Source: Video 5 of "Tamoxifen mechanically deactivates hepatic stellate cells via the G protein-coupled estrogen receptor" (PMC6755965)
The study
The authors culture primary, culture-activated human hepatic stellate cells (fibroblast-like liver cells) and test whether tamoxifen, and signalling through the G protein-coupled estrogen receptor (GPER), affects the cells' mechanical behaviour and migration.

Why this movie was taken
It is the control for the 72 h treatment series; companion movies show cells given tamoxifen, the GPER agonist G1, or tamoxifen plus GPER siRNA. "72h" is the treatment length, not the movie length. Cells are on a polyacrylamide gel of dual rigidity. Single greyscale panel, apparently transmitted light (exact mode not stated), with no fluorescent marker. A bar under the image marks the gel: soft on the right, stiff on the left, with an arrow pointing left. 25 frames; the printed clock runs from 00:00 to 06:00, read as hours:minutes (unit not printed), so about 15 min per frame. No scale bar is visible in the frames shown.

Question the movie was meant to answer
How do untreated control cells behave and move on a gel whose stiffness differs from one side to the other, and does their movement have any preferred direction?

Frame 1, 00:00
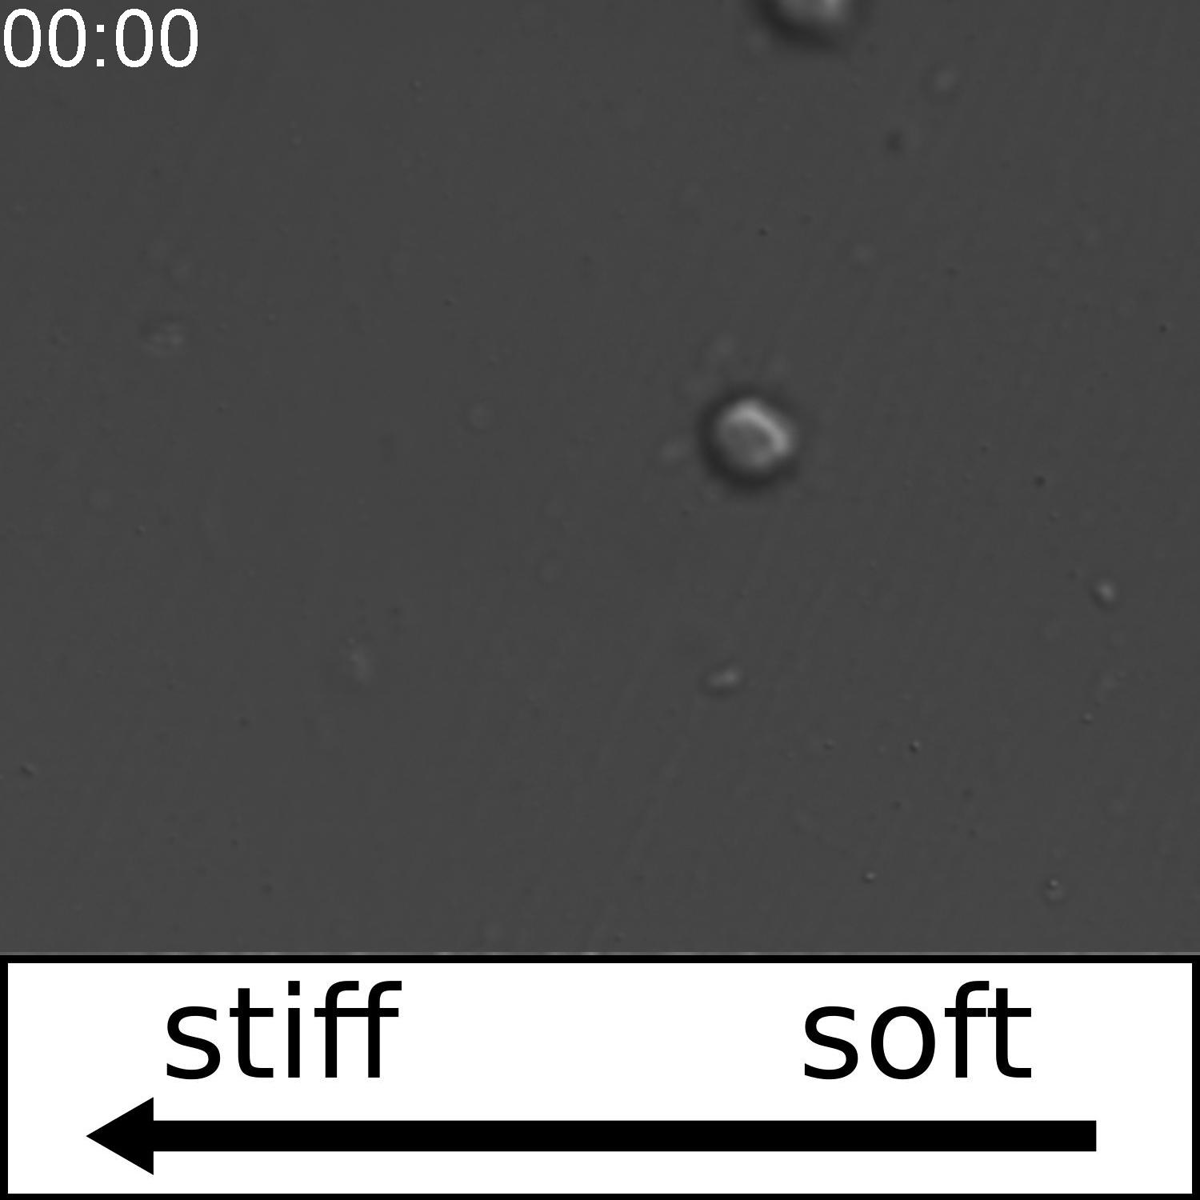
Hepatic stellate cells are the liver's main scar-forming cells. Once activated, as these were by culture, they become contractile and fibroblast-like. From other work, such cells move by pushing out actin-rich protrusions, anchoring them to matrix ligands through integrin adhesions, and pulling with actomyosin. On a stiff substrate an adhesion meets more resistance, so tension builds and the adhesion is reinforced through proteins such as talin and vinculin. On a soft one the substrate yields and grip is weaker. A cell spanning a difference in stiffness can therefore be drawn toward its stiffer side, which is durotaxis. In fibrosis this could bring stellate cells into already stiffened tissue. This untreated control asks whether that bias exists before tamoxifen or GPER signalling is altered.

At the start, one whole cell sits just to the soft side of mid-field, and a second is cut off by the field edge. The whole cell is compact and nearly round, its strong relief suggesting a thick body that has barely spread. Faint patches beside it may be thin protrusions gripping the gel, or only debris. It shows no clear leading edge or tail, so it is not yet visibly polarised toward either side. It is probably newly attached or weakly spread on compliant gel, although rounding before division would look similar.

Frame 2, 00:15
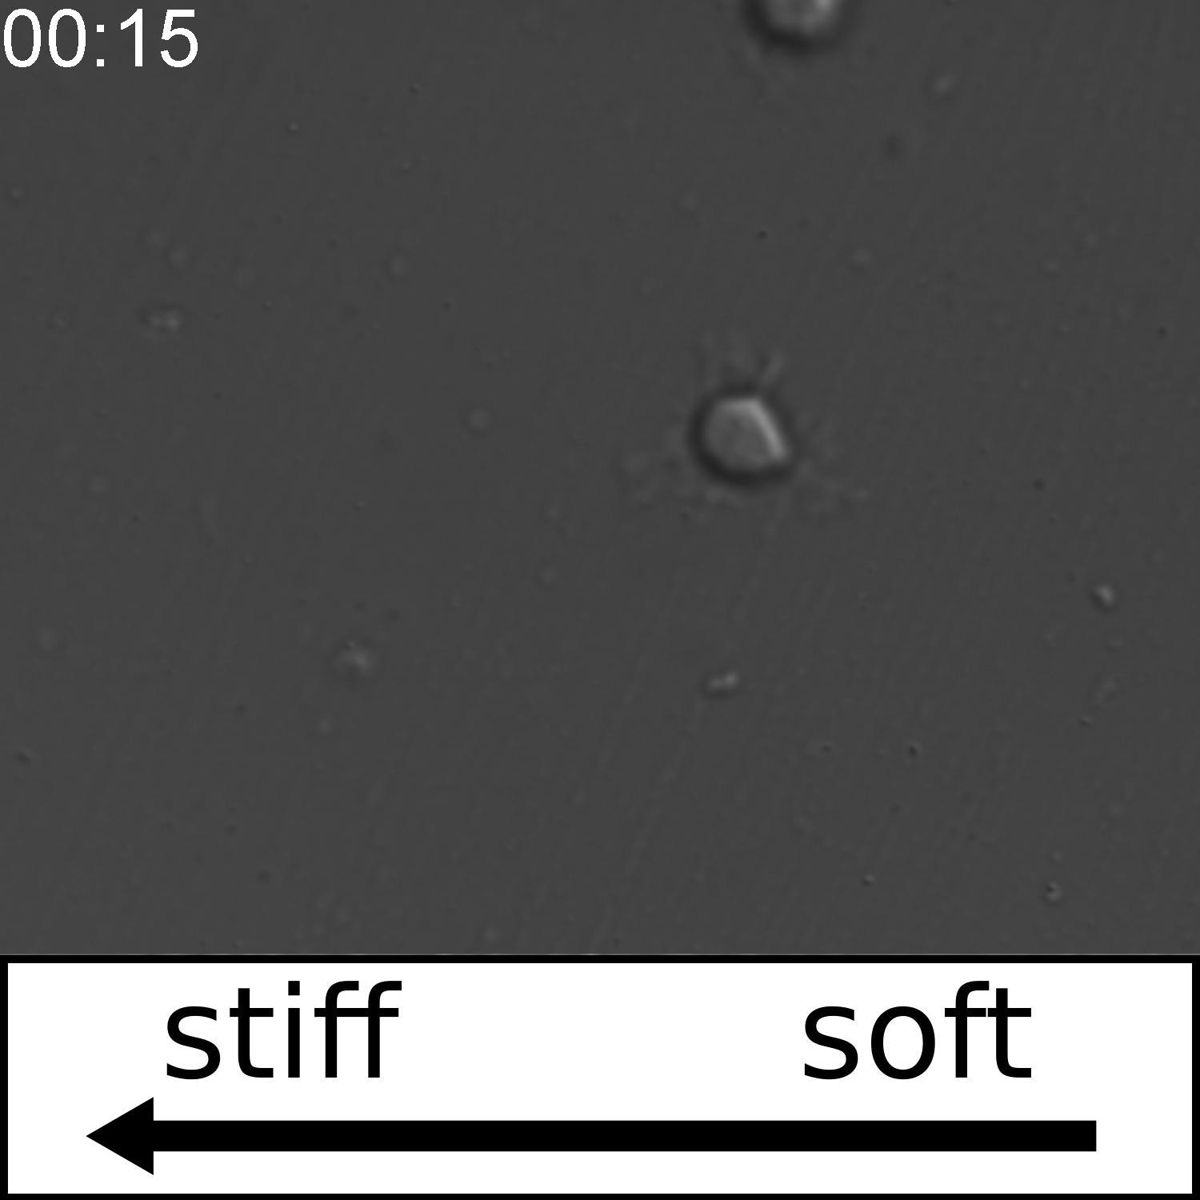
The stellate cell is starting to engage the gel all around its edge, but it has not yet chosen a direction. Faint, thin processes now radiate from several sides, toward both stiff and soft gel, so the earlier patches look more like cell extensions than debris, although slightly sharper focus may help reveal them. They could be actin-based protrusions probing for integrin attachments, or retraction fibres left by a cell that has pulled in.

The body has also changed from nearly round to angular, with a straight margin between two corners on its soft-facing side. Such a margin suggests cortical actomyosin pulled taut between anchored points. This makes rounding for division less likely without ruling it out.

The body's centre shifts only slightly toward stiff gel, by roughly a tenth of its diameter, and the reshaping could account for that. The cell remains thick and compact, so this is probing or early spreading rather than evidence of durotaxis.

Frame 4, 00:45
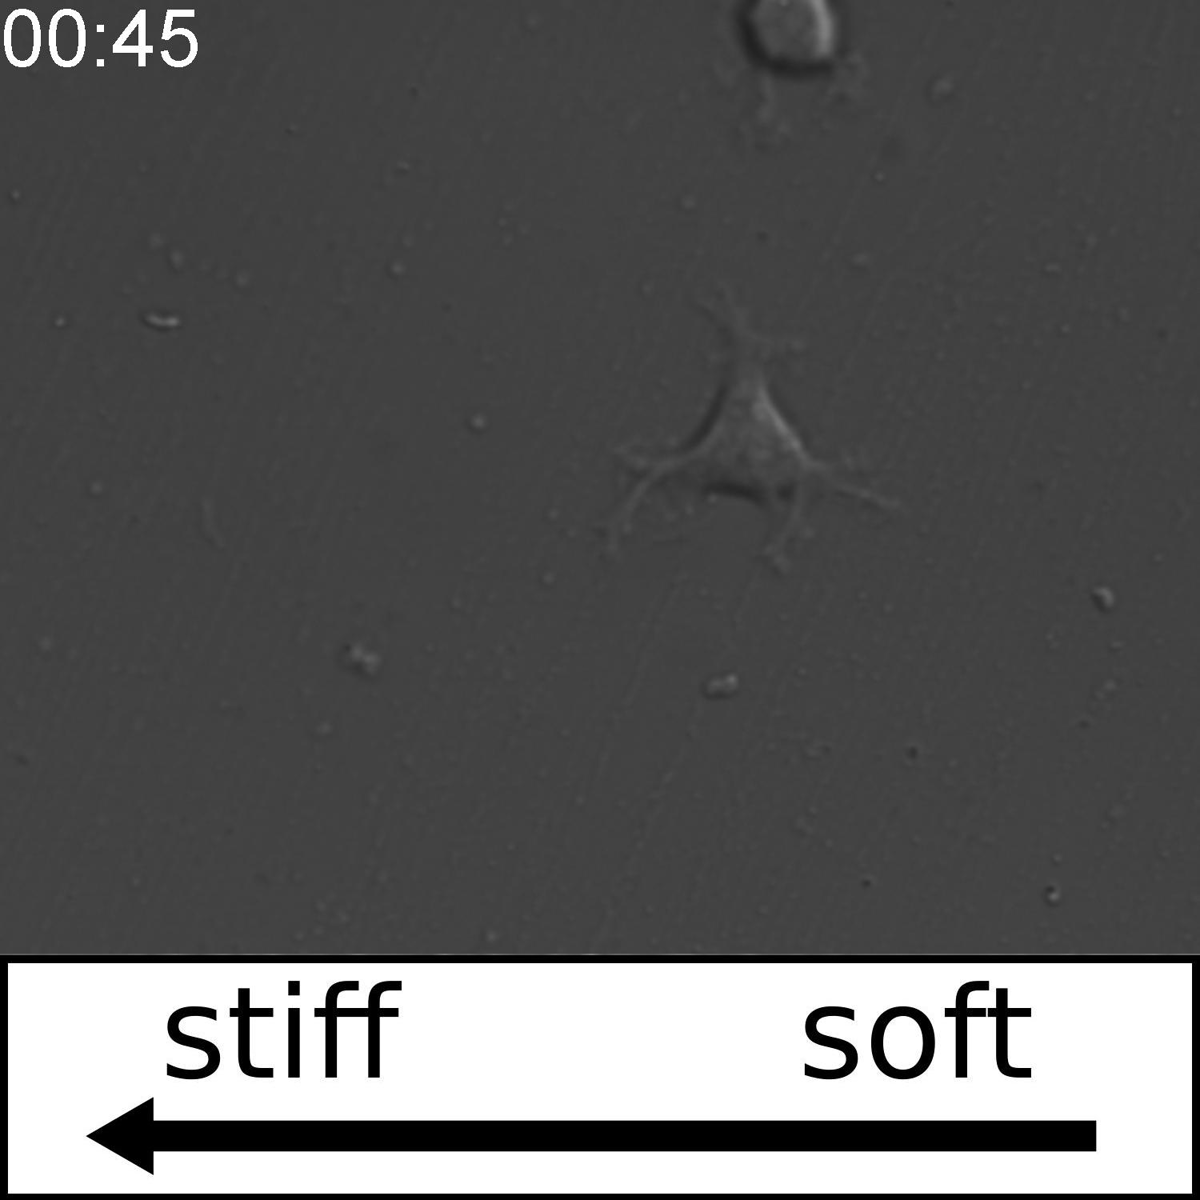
The stellate cell has now spread, anchoring at several points and pulling its body flat between them. Its processes strengthened first, including a long one on the stiff side by 00:30 while the body was still thick. By 00:45 the body has lost most of its relief and drawn out into a triangle with branched arms. Its inward-curving sides fit a contractile actomyosin cortex under tension between discrete adhesions, probably integrin-based, though neither is labelled. It spread as a single cell without dividing, so pre-division rounding now looks unlikely. The arms may be fresh protrusions, or the cell may be refilling retraction fibres.

The arms reach about equally far toward stiff and soft gel, and the body's centre has stayed nearly in place, so the small earlier shift toward stiff gel did not continue. This is spreading without durotaxis so far. The neighbour at the field edge remains rounded but is extending thin processes too, perhaps at an earlier stage of attachment.

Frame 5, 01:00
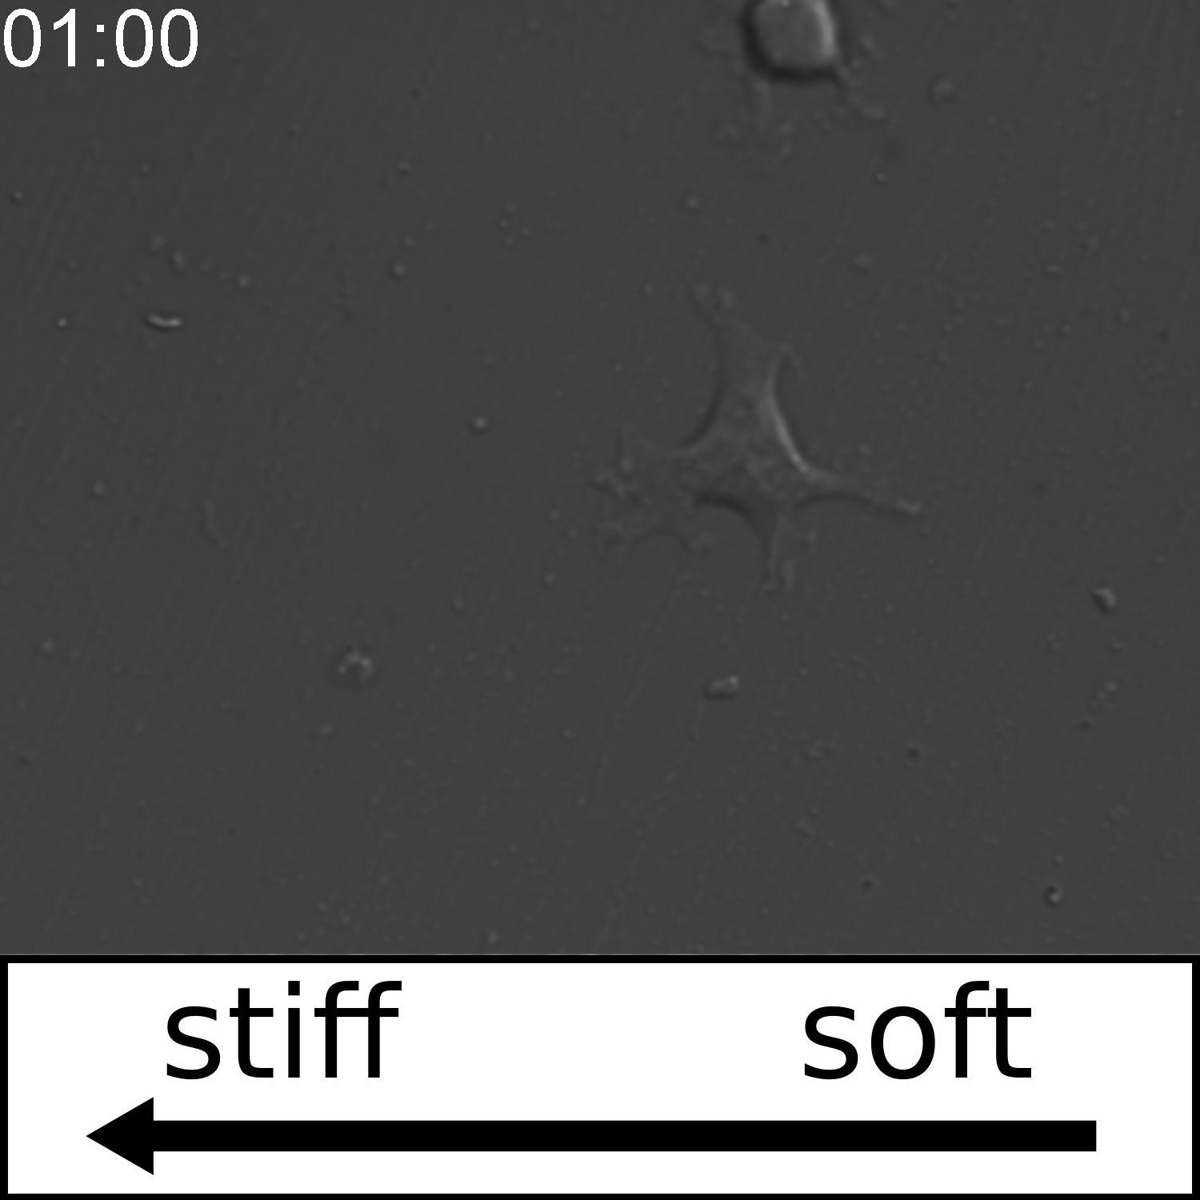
The stellate cell is shifting from spreading along narrow arms to filling the gaps between them with thin sheets. Toward stiff gel, the two branches seen at 00:45 now merge into a broad, very thin lamella with a ragged edge, and the upper arm has widened in the same way. This probably reflects Rac- and Arp2/3-driven branched actin pushing membrane forward between anchored processes. The soft-side arm has lengthened but stays narrow, and the soft-facing margin between it and the upper arm curves smoothly inward, as expected of contractile actomyosin under tension.

This is the first asymmetry in the type of protrusion, and it could be early polarisation toward stiff gel. However, the cell's reach has grown by similar small amounts on both sides and its body has hardly moved, so it is not yet migrating. The upper sheet, directed across the stiffness axis, also shows that broad protrusion is not confined to the stiff side.

The neighbour remains thick but has become squarer, with clearer processes at its corners, supporting a similar, slower spreading sequence.

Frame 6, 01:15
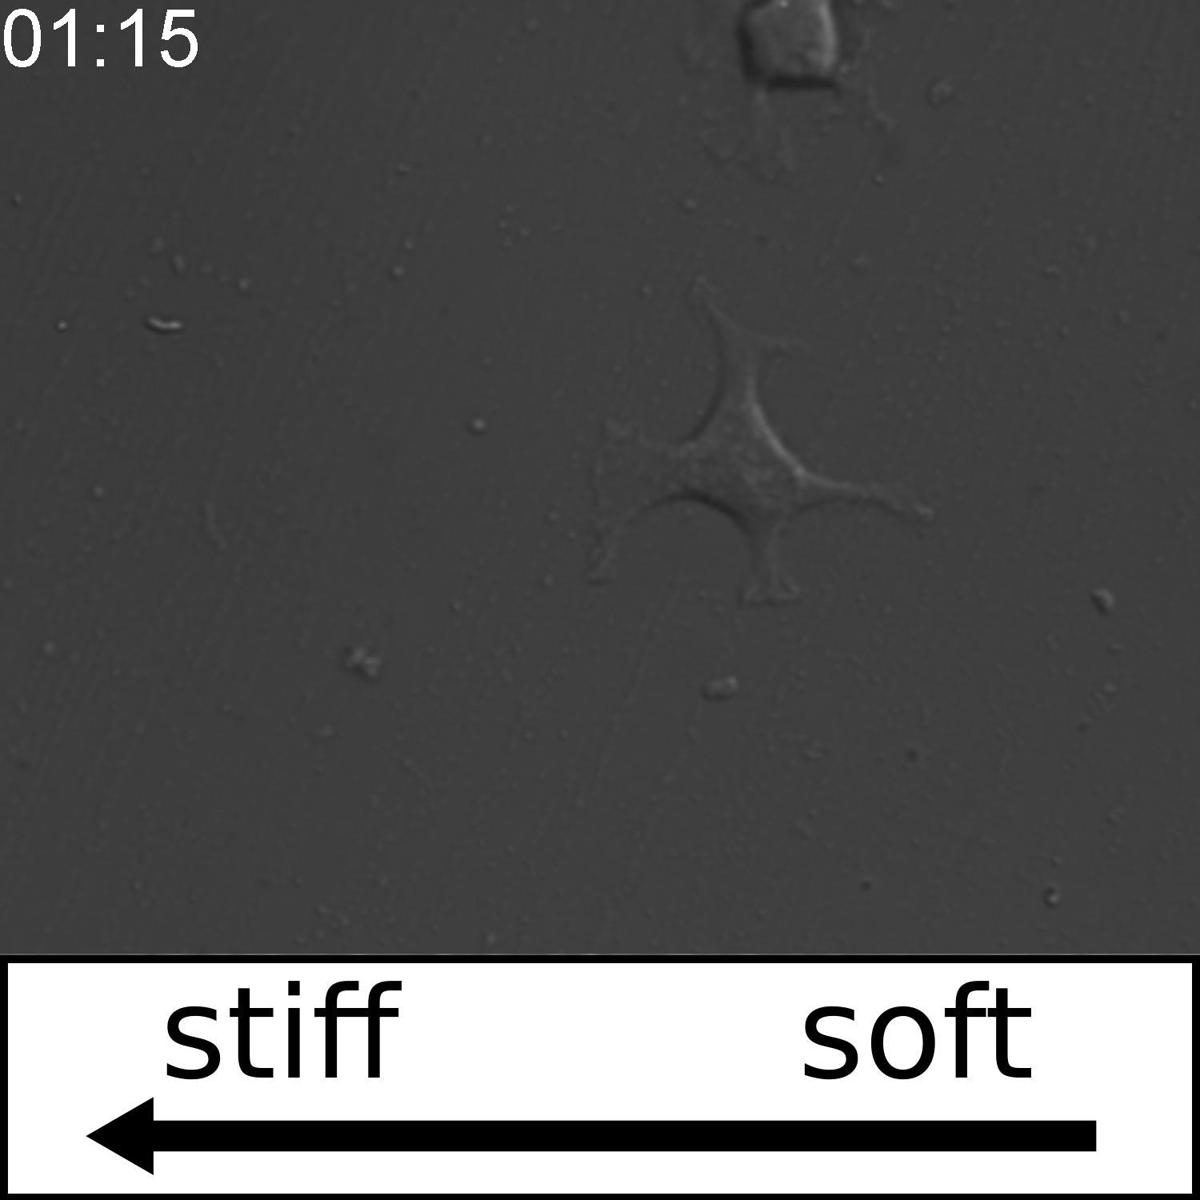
The stellate cell is tightening into a four-armed star, with broad protrusion now concentrated at the arm ends while the margins between them are drawn inward. The ragged stiff-side lamella has become a cleaner fan, its outer edge strung between two corners and the side facing away from the neighbour swept into a smooth arc. Such arcs fit actomyosin tension balanced by firm anchorage at the corners, probably where integrin adhesions have matured. The 01:00 suggestion that the cell was filling the gaps between its arms therefore holds only within the stiff-side fan.

The arm pointing away from the neighbour has flared into a foot. The arm toward the neighbour has narrowed, leaving its side branch toward soft gel, already present at 00:45, standing out as a thin strand. Broadening across the stiffness axis weakens the earlier hint of stiff-side polarisation. The soft-side arm has lengthened slightly and stays attached, so nothing has released as a tail. The body's small stiffward shift is no larger than its reshaping could produce: the cell is braced on both sides, not yet migrating.

The neighbour remains thick and square, but its processes have lengthened.

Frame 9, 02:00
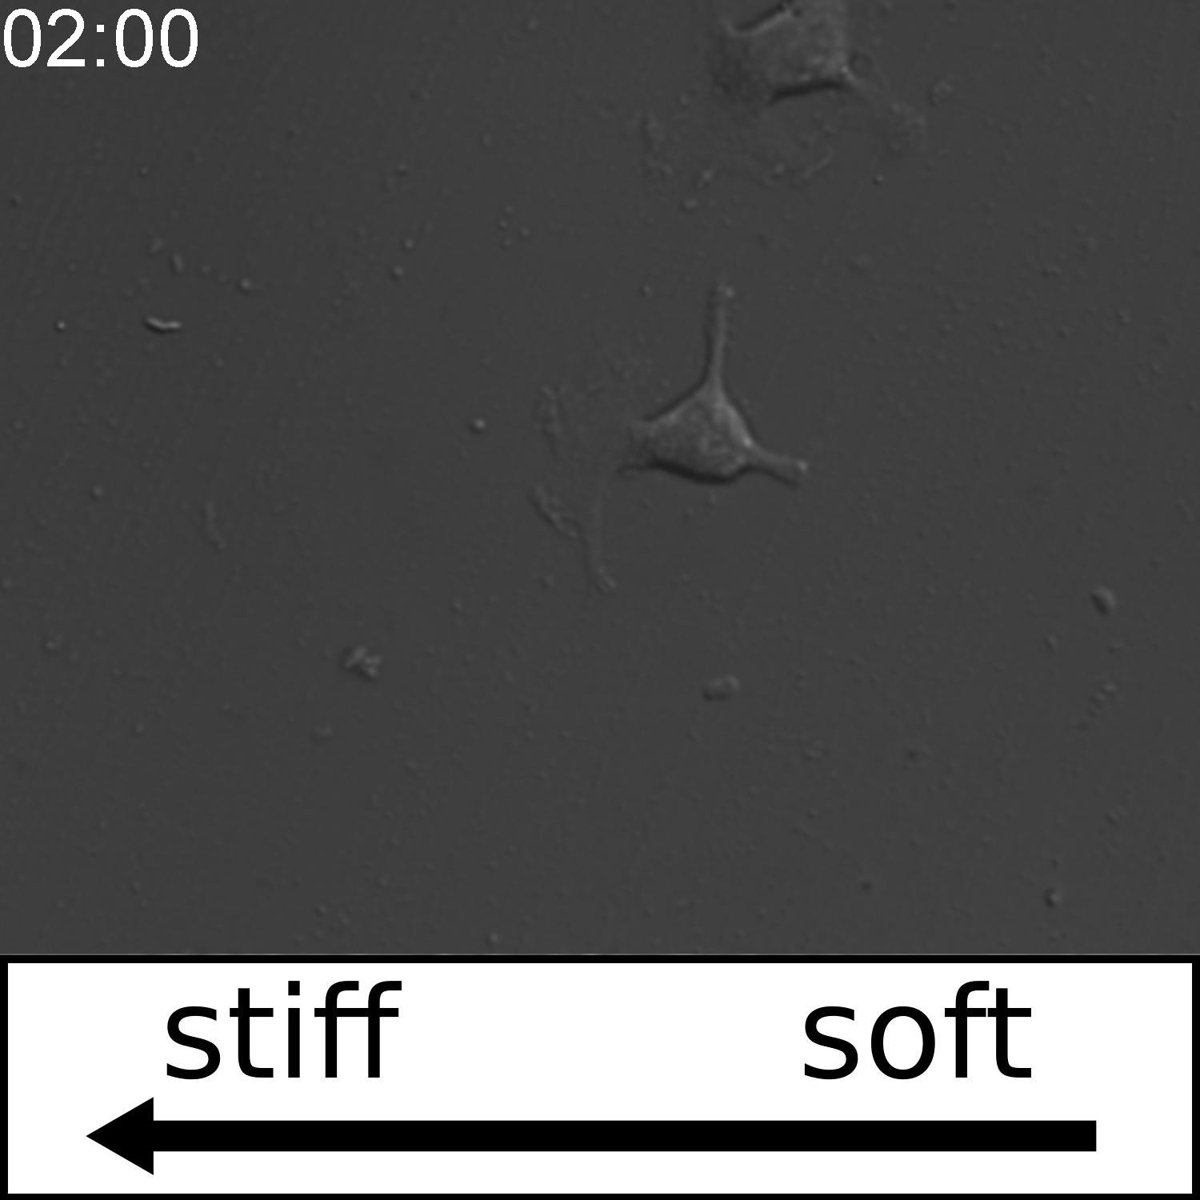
The stellate cell breaks its four-way brace and polarises toward stiff gel, holding there while releasing elsewhere. The foot pointing away from the neighbour first advances by about a third of a body length as its arm thins into a strand by 01:30, then is gone by 01:45. The soft-side arm stays taut until then, but by 02:00 it has recoiled to a short stump and the body is thicker, as expected when a contractile cell loses anchorage. Meanwhile the stiff-side lamella advances steadily with a ragged, probably actin-driven edge, and its far corner keeps its place on the gel.

This revives the stiff-side polarisation doubted at 01:15. The body creeps stiffward while the foot thins and releases, then takes a step about twice as long as the soft-side arm recoils. Weaker adhesion on compliant gel could explain the soft-side release, although ordinary adhesion turnover would look similar. The body has moved by about half its width, more toward stiff gel than toward the neighbour, so this is early migration consistent with durotaxis, not proof of it.

The neighbour is now flattening behind a broad, ruffled lamella that reaches toward both sides.

